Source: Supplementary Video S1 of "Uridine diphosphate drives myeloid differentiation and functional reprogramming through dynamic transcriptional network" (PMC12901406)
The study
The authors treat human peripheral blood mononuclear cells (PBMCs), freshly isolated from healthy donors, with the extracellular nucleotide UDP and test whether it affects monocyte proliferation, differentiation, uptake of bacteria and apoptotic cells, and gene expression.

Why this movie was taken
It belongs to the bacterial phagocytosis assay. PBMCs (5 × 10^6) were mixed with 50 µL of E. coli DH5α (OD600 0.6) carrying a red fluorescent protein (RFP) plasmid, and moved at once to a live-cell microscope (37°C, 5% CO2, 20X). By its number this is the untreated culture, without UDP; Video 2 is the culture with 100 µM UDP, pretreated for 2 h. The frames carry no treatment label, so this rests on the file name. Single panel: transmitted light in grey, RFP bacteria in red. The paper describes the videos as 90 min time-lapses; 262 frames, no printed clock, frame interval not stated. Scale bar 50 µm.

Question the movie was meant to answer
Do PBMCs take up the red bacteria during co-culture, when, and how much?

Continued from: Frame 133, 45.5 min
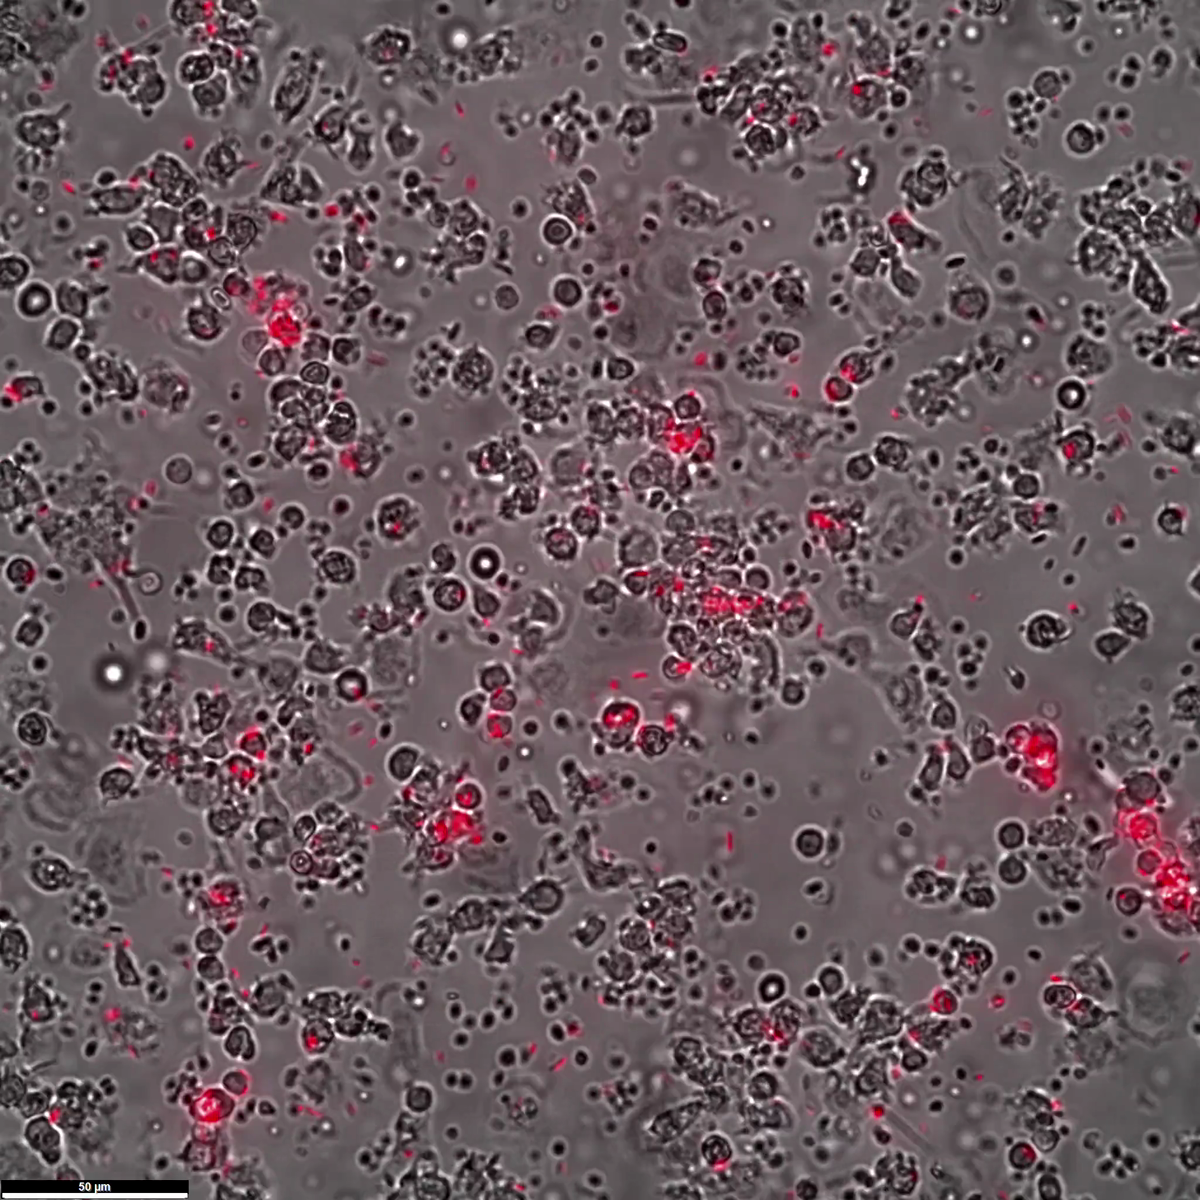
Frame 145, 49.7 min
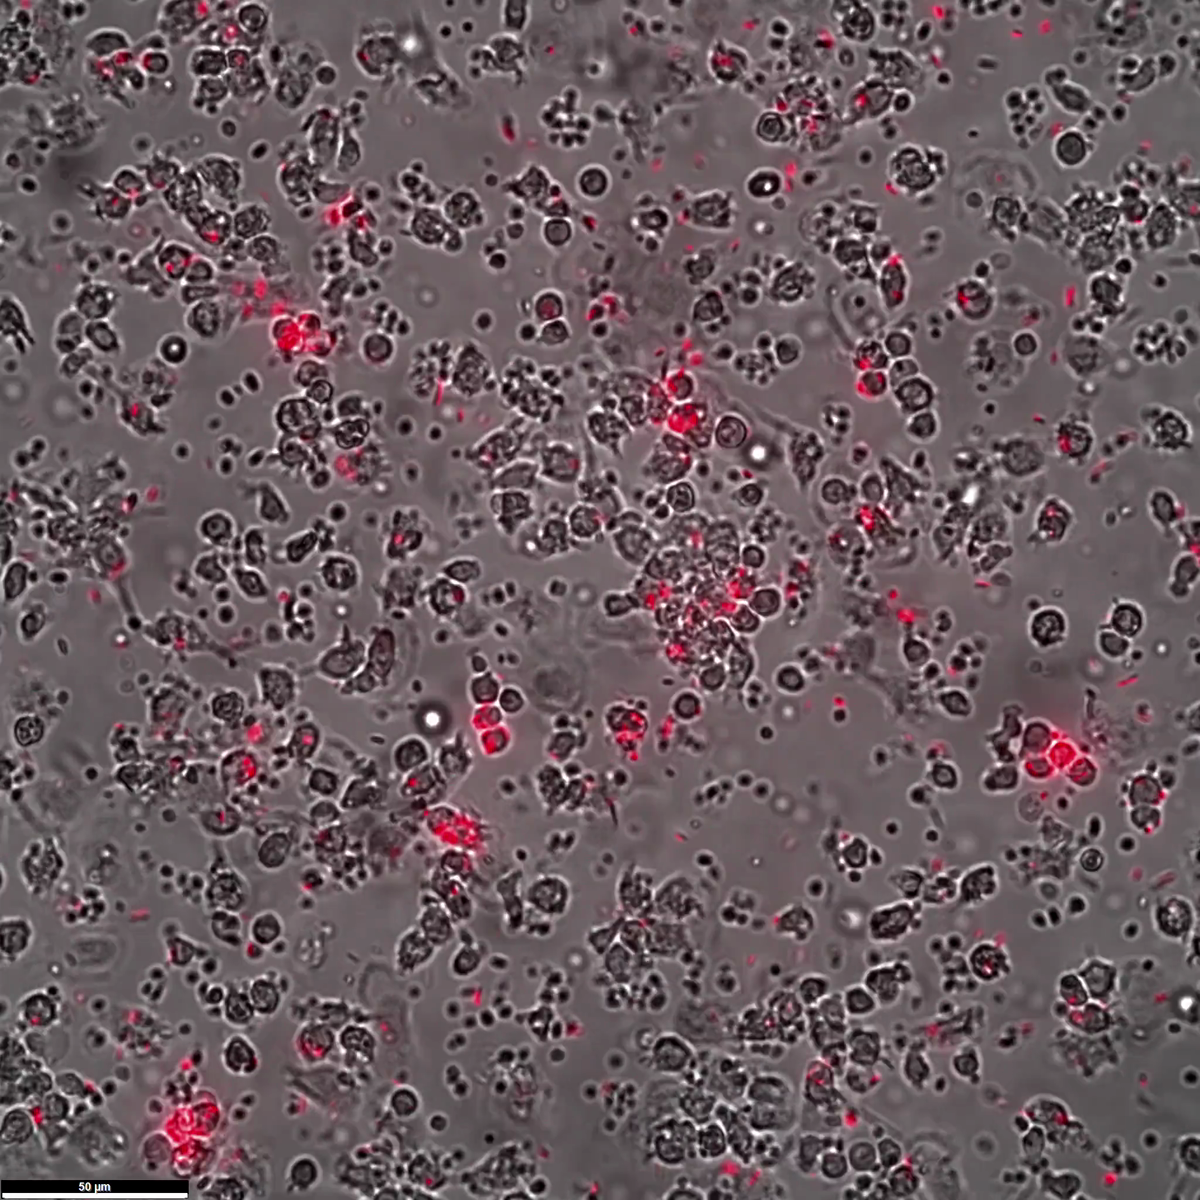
Weakly held bacterial assemblies are being carried off, while some cells keep what they hold. Near the right edge, the RFP-coated string is gone by 46.2 min, leaving cells with only small rim spots, so most of its bacteria were on drifting cells rather than taken up by residents. The neighbouring clump stays and rearranges: RFP first lies beside and between its cells, then by 49.0–49.7 min covers one round cell flanked by nearly unlabelled neighbours. A filled outline alone does not show phagocytosis.

The granular cell that took RFP from its round neighbour keeps the patch within its outline from about 47.6 min, and the two shift together by roughly 9 µm. The patch now follows the granular cell, so it is firmly bound or being taken up.

The compact body below and left of the centre resolves by 48–50 min into a ruffled, irregular cell with RFP across most of its area. Its ragged edge and granularity fit a monocyte better than a lymphocyte, and it shifts with its load rather than breaking up.

At lower left, what was mainly one bright cell becomes a wider RFP-rich group by 46.9 min, probably by capturing bacteria or bacteria-bearing cells. The streak in the central aggregate breaks into patches as its cells shift. Free rods remain.

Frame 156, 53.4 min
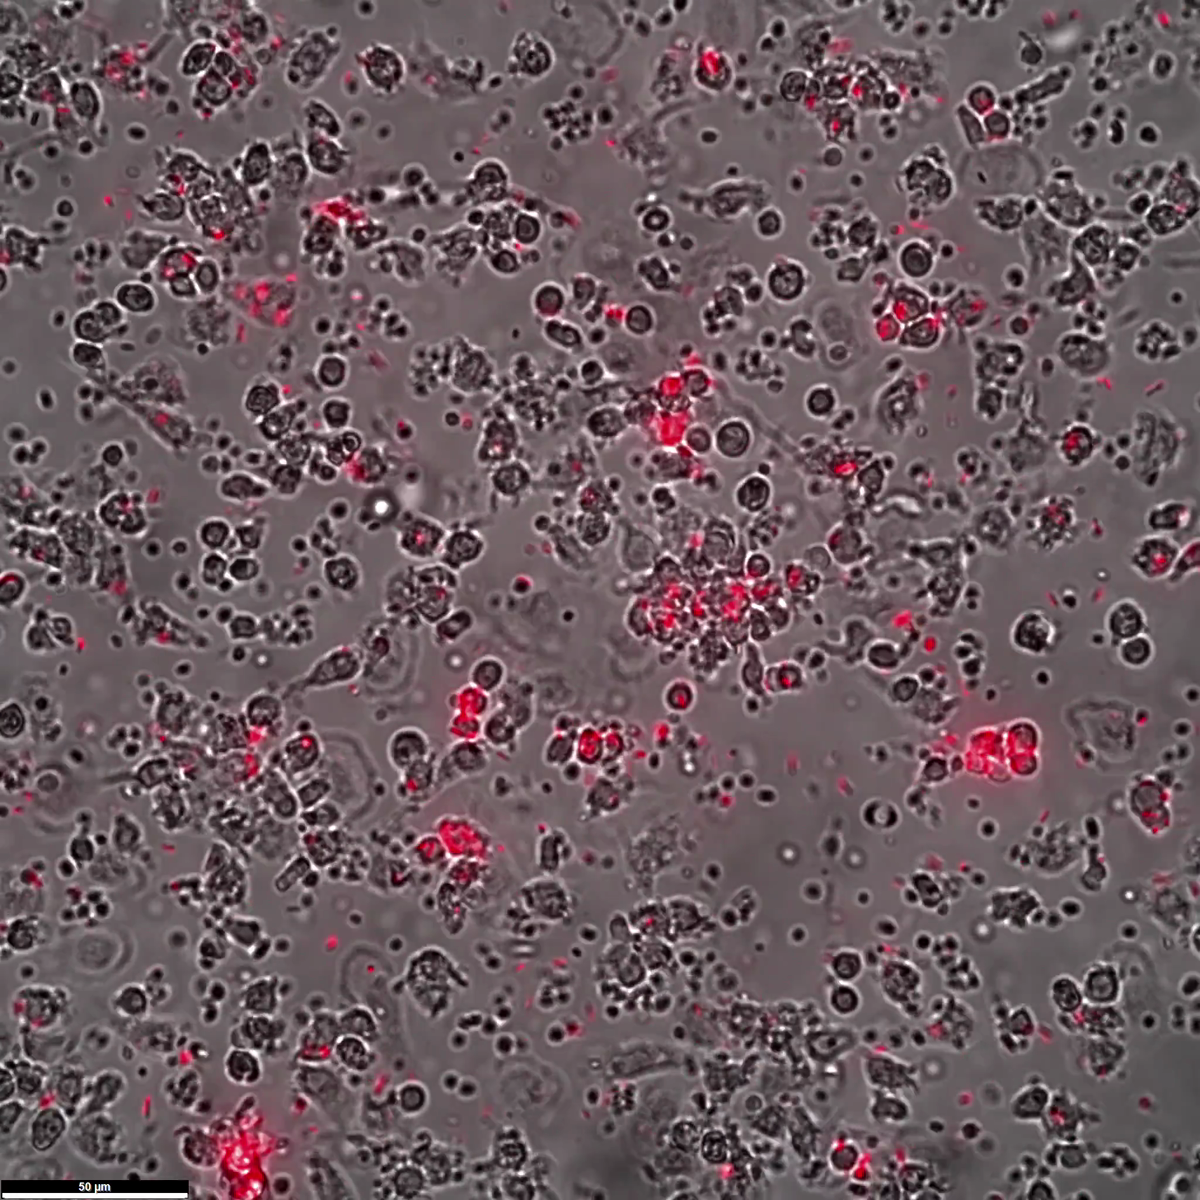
Cells are reshuffling around the bacteria-rich hubs, and bacterial loads now travel with their hosts. Near the right edge, the clump sheds most of its unlabelled neighbours, becomes a compact RFP-rich body by 52.1 min, then opens by 53.4 min into several cells with RFP-lit outlines. A rolling or loosening group of coated cells explains this better than new uptake.

The lower-left group moves roughly 15 µm while keeping its RFP; drift or crawling could carry it. Above and right of the central aggregate, a bright RFP patch shifts a similar distance with an irregular, granular cell, possibly a monocyte. The ruffled cell below and left of the aggregate stays within a few micrometres and keeps a mottled load as small cells come and go at its edge. Such retention supports firm binding or uptake, but cannot distinguish them.

At upper left, the bright round cells depart by 51.7 min and uncover a flat, granular cell that has held separate, dimmer RFP patches since about 40 min. Its patches stay spread across its footprint when its neighbours leave, so they belong to it: bacteria trapped beneath a spread monocyte or inside one would look this way. The central aggregate retains its patches. No engulfment can be followed.

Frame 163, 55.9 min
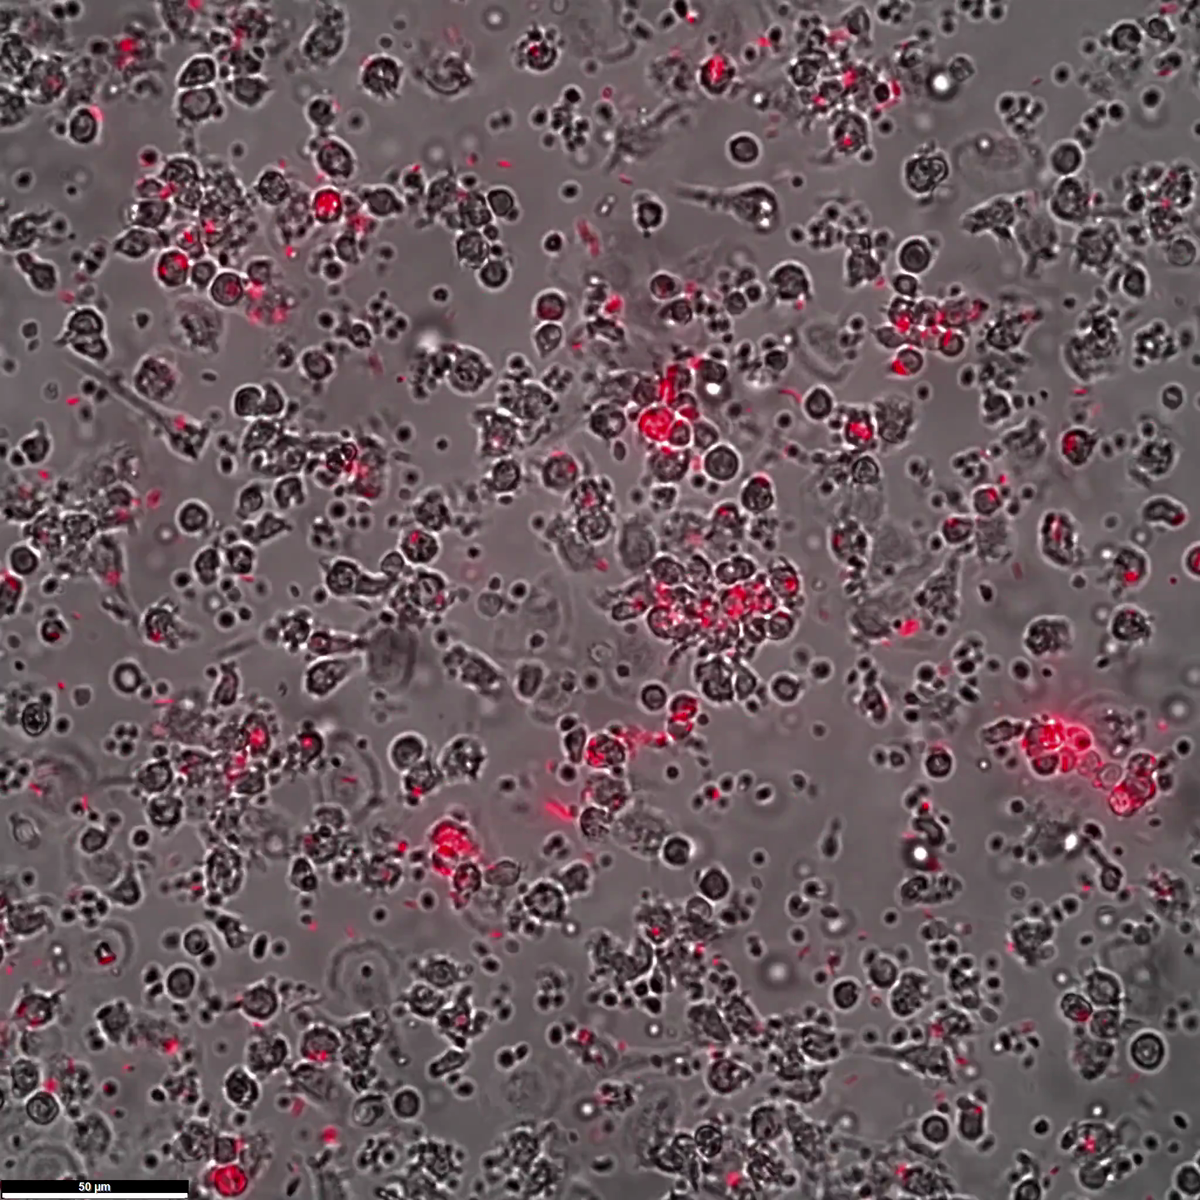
Bacteria-coated groups are still breaking, refolding and joining, while a few single cells hold their bacteria steadily. Near the right edge, the opened clump closes into a compact body by about 54.1 min, then unfolds abruptly by 55.5 min into a chain reaching a neighbour that had carried only RFP spots. That neighbour looks much brighter by 55.9 min, probably because coated cells or bacteria were delivered to it. Such rapid refolding suggests flexible, adhesive links, perhaps bacteria or platelets, moved by flow. The lower-left hub loses most of its load between 54.5 and 55.2 min, leaving one RFP-filled round cell, so even long-lived hubs can detach.

Better uptake candidates lie right of the central aggregate. One cell holds RFP within its outline throughout, and a granular, ruffled neighbour, possibly a monocyte, keeps RFP while elongating. Internalised bacteria would behave this way, but so would firmly bound ones; no engulfment can be followed. The central aggregate keeps RFP largely among its cells.

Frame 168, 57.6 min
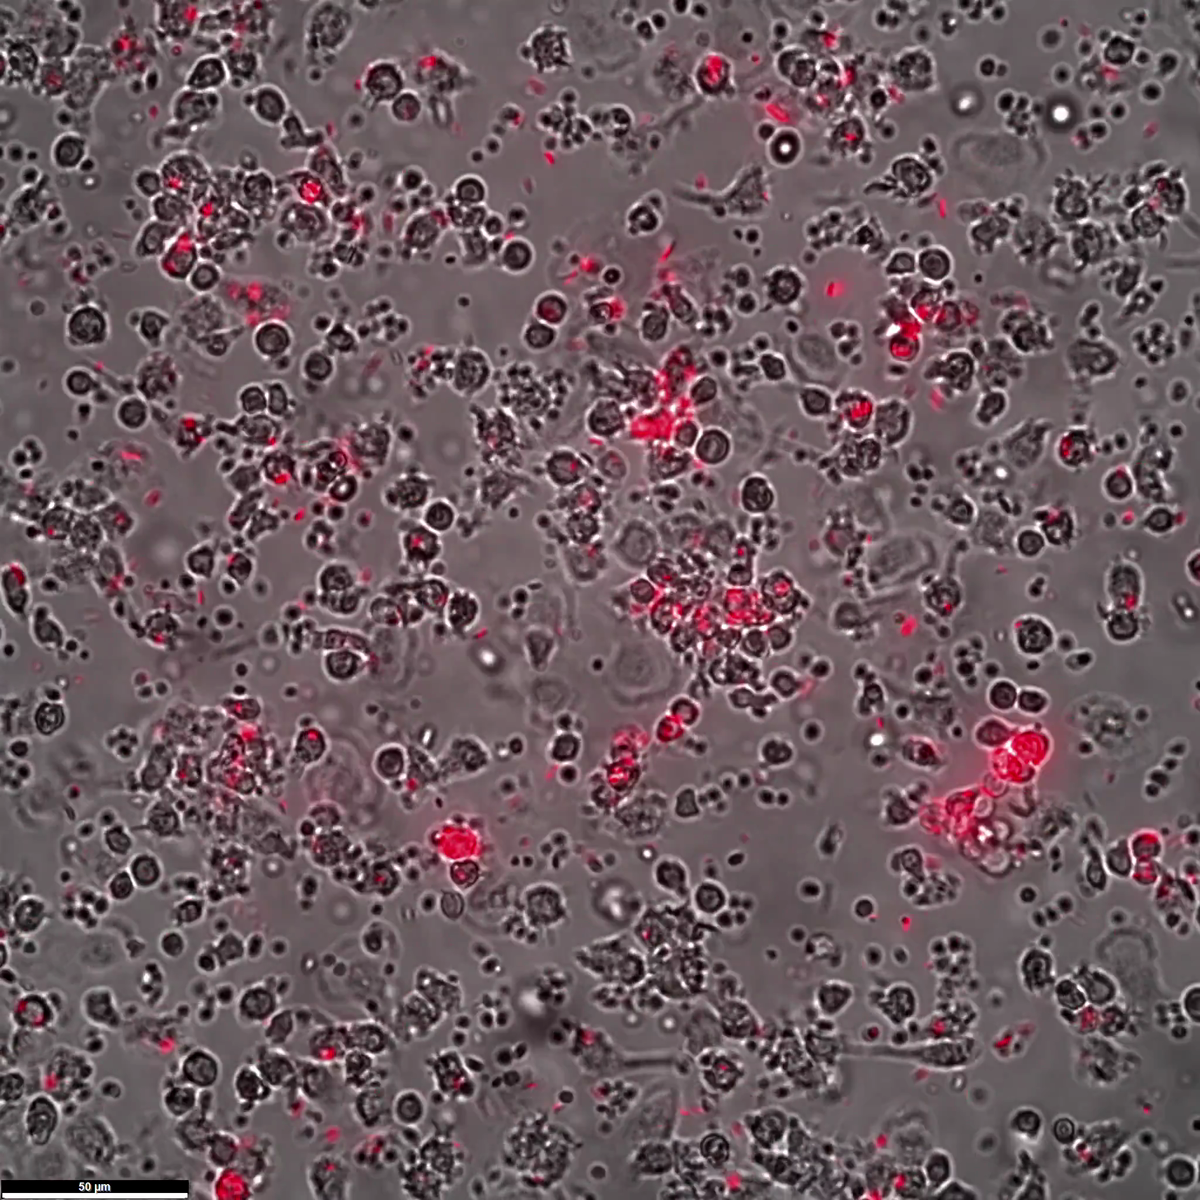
The bacteria-laden cell assembly near the right edge behaves as a flexible raft pushed by fluid. It stays an open chain until about 56.9 min, closes into one elongated mass by 57.2 min, and by 57.6 min has swung round into a bright pair of cells joined to a looser RFP-rich group. Parts of it moved 30–40 µm between the last two frames, far faster than monocytes usually crawl, so flow or release from a tether is more likely than active migration. Its links bend without breaking here, which suits adhesive bridges between coated cells.

The ruffled cell below and left of the central aggregate behaves differently: it stays in place with RFP across its body, consistent with an adherent cell that holds its bacteria itself. The remaining bright cell at lower left also barely moves.

Above and right of the central aggregate, a round cell keeps RFP inside its outline throughout and remains a candidate for uptake. The elongated granular cell shows less RFP by 57.6 min, probably through detachment, rotation or focus, so I gave its retention too much weight. The central aggregate stays loaded; no engulfment can be followed.

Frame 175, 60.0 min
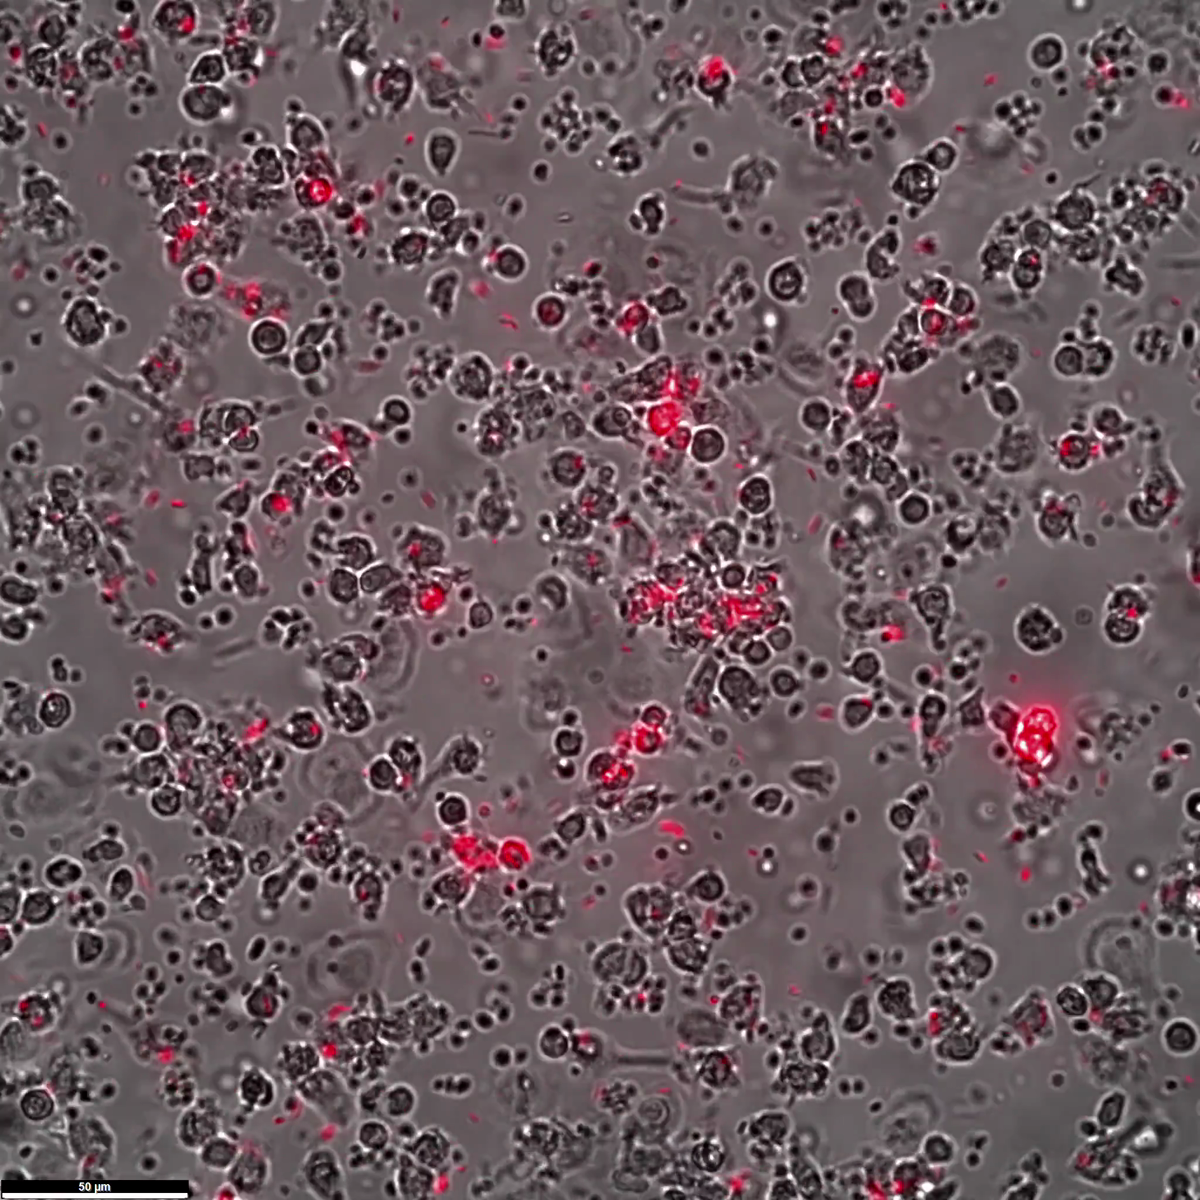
Flow is now testing the bonds between bacteria-coated cells, and the raft near the right edge breaks. At 57.9 min its looser RFP-rich group still hangs from the bright pair; by 58.3 min it is gone, and a similar group, perhaps the same one, appears about 50 µm away, only to vanish by 58.6 min. Such speed fits fluid drift, not crawling. My reading that its links bend without breaking was therefore too strong. The bright pair stays as a compact body beside a granular, unlabelled cell, possibly an adherent monocyte that tethers it.

Capture continues elsewhere: to the left of the central aggregate, an RFP-laden cell lodges between two granular cells at 57.9 min, where none was 20 s before, and is still held at 60.0 min. It arrived already loaded, so its brightness reports delivery rather than uptake there. Below and left of the aggregate, the ruffled, RFP-filled cell gains or uncovers a smaller RFP-bearing partner between 59.7 and 60.0 min.

One round cell in the upper-left aggregate keeps bright RFP within its outline throughout, so it is a candidate for uptake, though tightly bound bacteria would look alike. Right of the central aggregate, an RFP-bright clump about 4 µm across lies free on the surface, not yet held by a granular cell. The central aggregate stays loaded; no engulfment can be followed.

